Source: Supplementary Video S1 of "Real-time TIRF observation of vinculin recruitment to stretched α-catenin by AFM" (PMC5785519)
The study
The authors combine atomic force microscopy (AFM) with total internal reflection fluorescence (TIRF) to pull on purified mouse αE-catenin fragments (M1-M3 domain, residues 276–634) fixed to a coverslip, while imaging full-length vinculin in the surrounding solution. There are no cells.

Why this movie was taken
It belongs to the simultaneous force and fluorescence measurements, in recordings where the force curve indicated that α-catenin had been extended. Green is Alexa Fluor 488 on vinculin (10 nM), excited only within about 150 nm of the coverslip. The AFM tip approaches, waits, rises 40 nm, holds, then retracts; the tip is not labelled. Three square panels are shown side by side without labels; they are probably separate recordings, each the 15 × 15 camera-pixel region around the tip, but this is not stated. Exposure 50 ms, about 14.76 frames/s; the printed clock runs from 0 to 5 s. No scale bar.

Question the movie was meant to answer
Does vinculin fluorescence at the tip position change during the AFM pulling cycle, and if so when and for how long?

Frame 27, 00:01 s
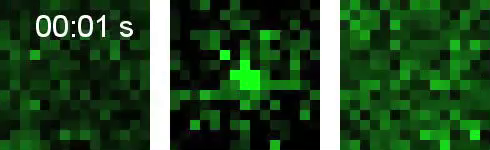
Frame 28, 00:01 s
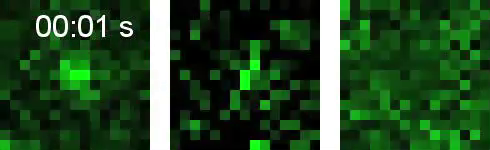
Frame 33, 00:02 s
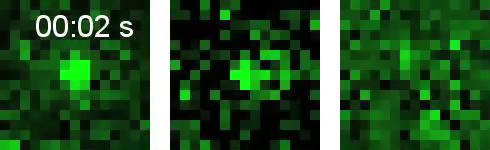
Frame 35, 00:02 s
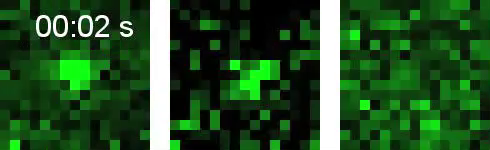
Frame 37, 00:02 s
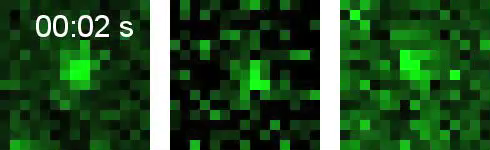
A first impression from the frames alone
Vinculin arrives at different times but is lost from all three tips within about one exposure. Seen: a compact central spot appears at frame 27 (middle), 28 (first) and 37 (third). By the notes all three are strong at frame 54. At frame 55 the first is at background and the others keep only weak central pixels; at 56 none remains. Holds are about 1.9, 1.8 and 1.2 s. Inference: arrival looks like chance, while loss looks imposed by a shared event, probably retraction in recordings aligned to the cycle. These holds would then be cut short and give only a minimum bound lifetime. A loss in about one exposure is also a clue to mechanism: vinculin on a slowly lifted tether should fade, whereas tether rupture, forced release or a fast retraction should give a step.

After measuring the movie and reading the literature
Vinculin spots vanish together when tip retracts
In three displayed recordings, glowing vinculin appears under the pulling tip at different moments but is lost at the same moment, within one or two camera frames of the programmed start of tip retraction, as the paper itself reports.

What could not be tested comes first. No published file matches light, height and force for one recording, and hold time was not varied. That retraction causes the loss, and how, is therefore inference. What is seen is timing.

The movie shows fluorescent vinculin gathering where an AFM tip holds α-catenin under tension. In camera pixels, a central spot switches on at frame 28 (panel 1), 27 (panel 2) and 37 (panel 3). All three are near full strength at frame 54 and fall at frame 55, to 3%, 33% and 36% of plateau. Panels 1 and 2 are at background by frame 56; panel 3 keeps 25% there and clears at 57. So common loss is confirmed in 3 of 3, but loss within one exposure in 2 of 3. Staggered arrival rests on panel 3; chance arrival is untestable with three onsets.

The paper already gives the first reader's explanation. Its program retracts at 3.68 s, the AFM controller triggers the camera, and frame 55 is exposed at about 3.66-3.71 s. Figure 3a plots these traces with the common drop, and the text says pulses fall at the beginning of retraction. Two cautions apply. The displayed class, 16 of 2264, is described by this same timing, so synchrony is partly selected. And no single exposure phase reproduces all three frame-55 residuals; free fits start at 3.63-3.66 s, slightly before nominal retraction. The agreement is good to about one frame.

Vinculin lifted smoothly through a 150 nm field should keep 79% at frame 56 and 50% at frame 58. Planted fades are measured correctly, and this model fails in 3 of 3 panels even with its start free. Panel 3, however, is not a clean step. In Video S2, two of three spots stay steady through the same frames; the third, noisy throughout, falls at frame 54 and later recovers, so the control is good but not perfect. Fig 4a's large force drops begin near 3.75 s, later than the loss in panels 1 and 2 but not clearly later than the tail of panel 3, and its curves are not matched to panels. Early unbinding on further stretch, the authors' view, fits best; an early break or release from the 15 nm gap under the tip remains possible.

The nearest independent result opened is newly bound full-length vinculin leaving talin in about 0.4 s at 40 pN. What is added here is small: smooth lift-out is excluded in these three recordings, and visible holds are minimum lifetimes if retraction ends them.

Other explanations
1) Vinculin carried smoothly up through the 150 nm field. Predicts 0.97, 0.79, 0.63, 0.50, 0.40 at frames 55-59; planted fades are recovered. Even with start time free between 3.50 and 3.75 s, chi2 is 130-192 for 13 points in 3 of 3 panels. About 0.03. Against my own step model: panel 3 fits poorly even with a free decay length (39 for 13; best 30 nm), so its loss is not a clean step. A sudden snap upwards is untested.
2) Complete tether rupture. In Fig 4a the large force drops start near 3.75 s, after frame 55. But curves are not matched to the three panels, smaller early peaks exist, and panel 3 still has signal in frame 56 (exposed from 3.73 s). About 0.15.
3) Bleaching or blinking: 3 of 3 coinciding is unlikely; paper reports steps lasting over 20 s. About 0.02.
4) Laser, focus or tip-optics change: steady S1 surround; S2 panels 1 and 2 stay at 0.92-1.24 at frames 54-58. S2 panel 3 falls from 0.96 to 0.56 at 53-54 and recovers; it is noisy and fluctuates elsewhere too, but counts mildly against a clean control. About 0.03.
5) Vinculin held in the roughly 15 nm tip-glass gap and freed as it opens: about 0.1. Against: paper saw no pulses with M2-M3, and 2/2041 without extension, unsynchronised.
6) Selection of matching recordings: certain to some degree; size unknown.

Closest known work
PMC5785519 (opened, whole text): the source; same recordings, same loss, same retraction explanation. Left as new: only the lift-out calculation and the point that holds are minimum lifetimes.
PMC10354202 (opened, passages only): the nearest independent paper. Full-length vinculin on talin R3 under a 40 pN pulse leaves in about 0.4 s when newly bound and about 7 s when matured. Same kind of force-driven loss; differs in partner, readout and controlled force. Here loss takes one to two frames, but force is uncontrolled and rising, so rates cannot be compared.
PMC4843013 (opened, passages only): same group, AFM only; bound vinculin raises α-catenin unfolding force; no fluorescence timing.
PMC11333002, PMC7305319 (titles and abstracts only): talin-vinculin under force.
Ref 27 of the source (α-catenin and vinculin head) was not found in my searches and not opened.

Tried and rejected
Fade before loss: none in 3 of 3.
Smooth lift-out: rejected in 3 of 3, with planted positive control and free start time.
Illumination step: none in S1 surround.
S2 through the same frames with the same template: 2 of 3 steady; panel 3 dips and recovers.
Millisecond timing from frame-55 residuals: rejected. No single exposure phase fits all three panels, and free fits put the start at 3.63-3.66 s, before the nominal 3.68 s; pixels are clipped.
Chance arrival: not testable with three onsets.
Matched height/force overlay and varied hold times: cannot be run with the published files.

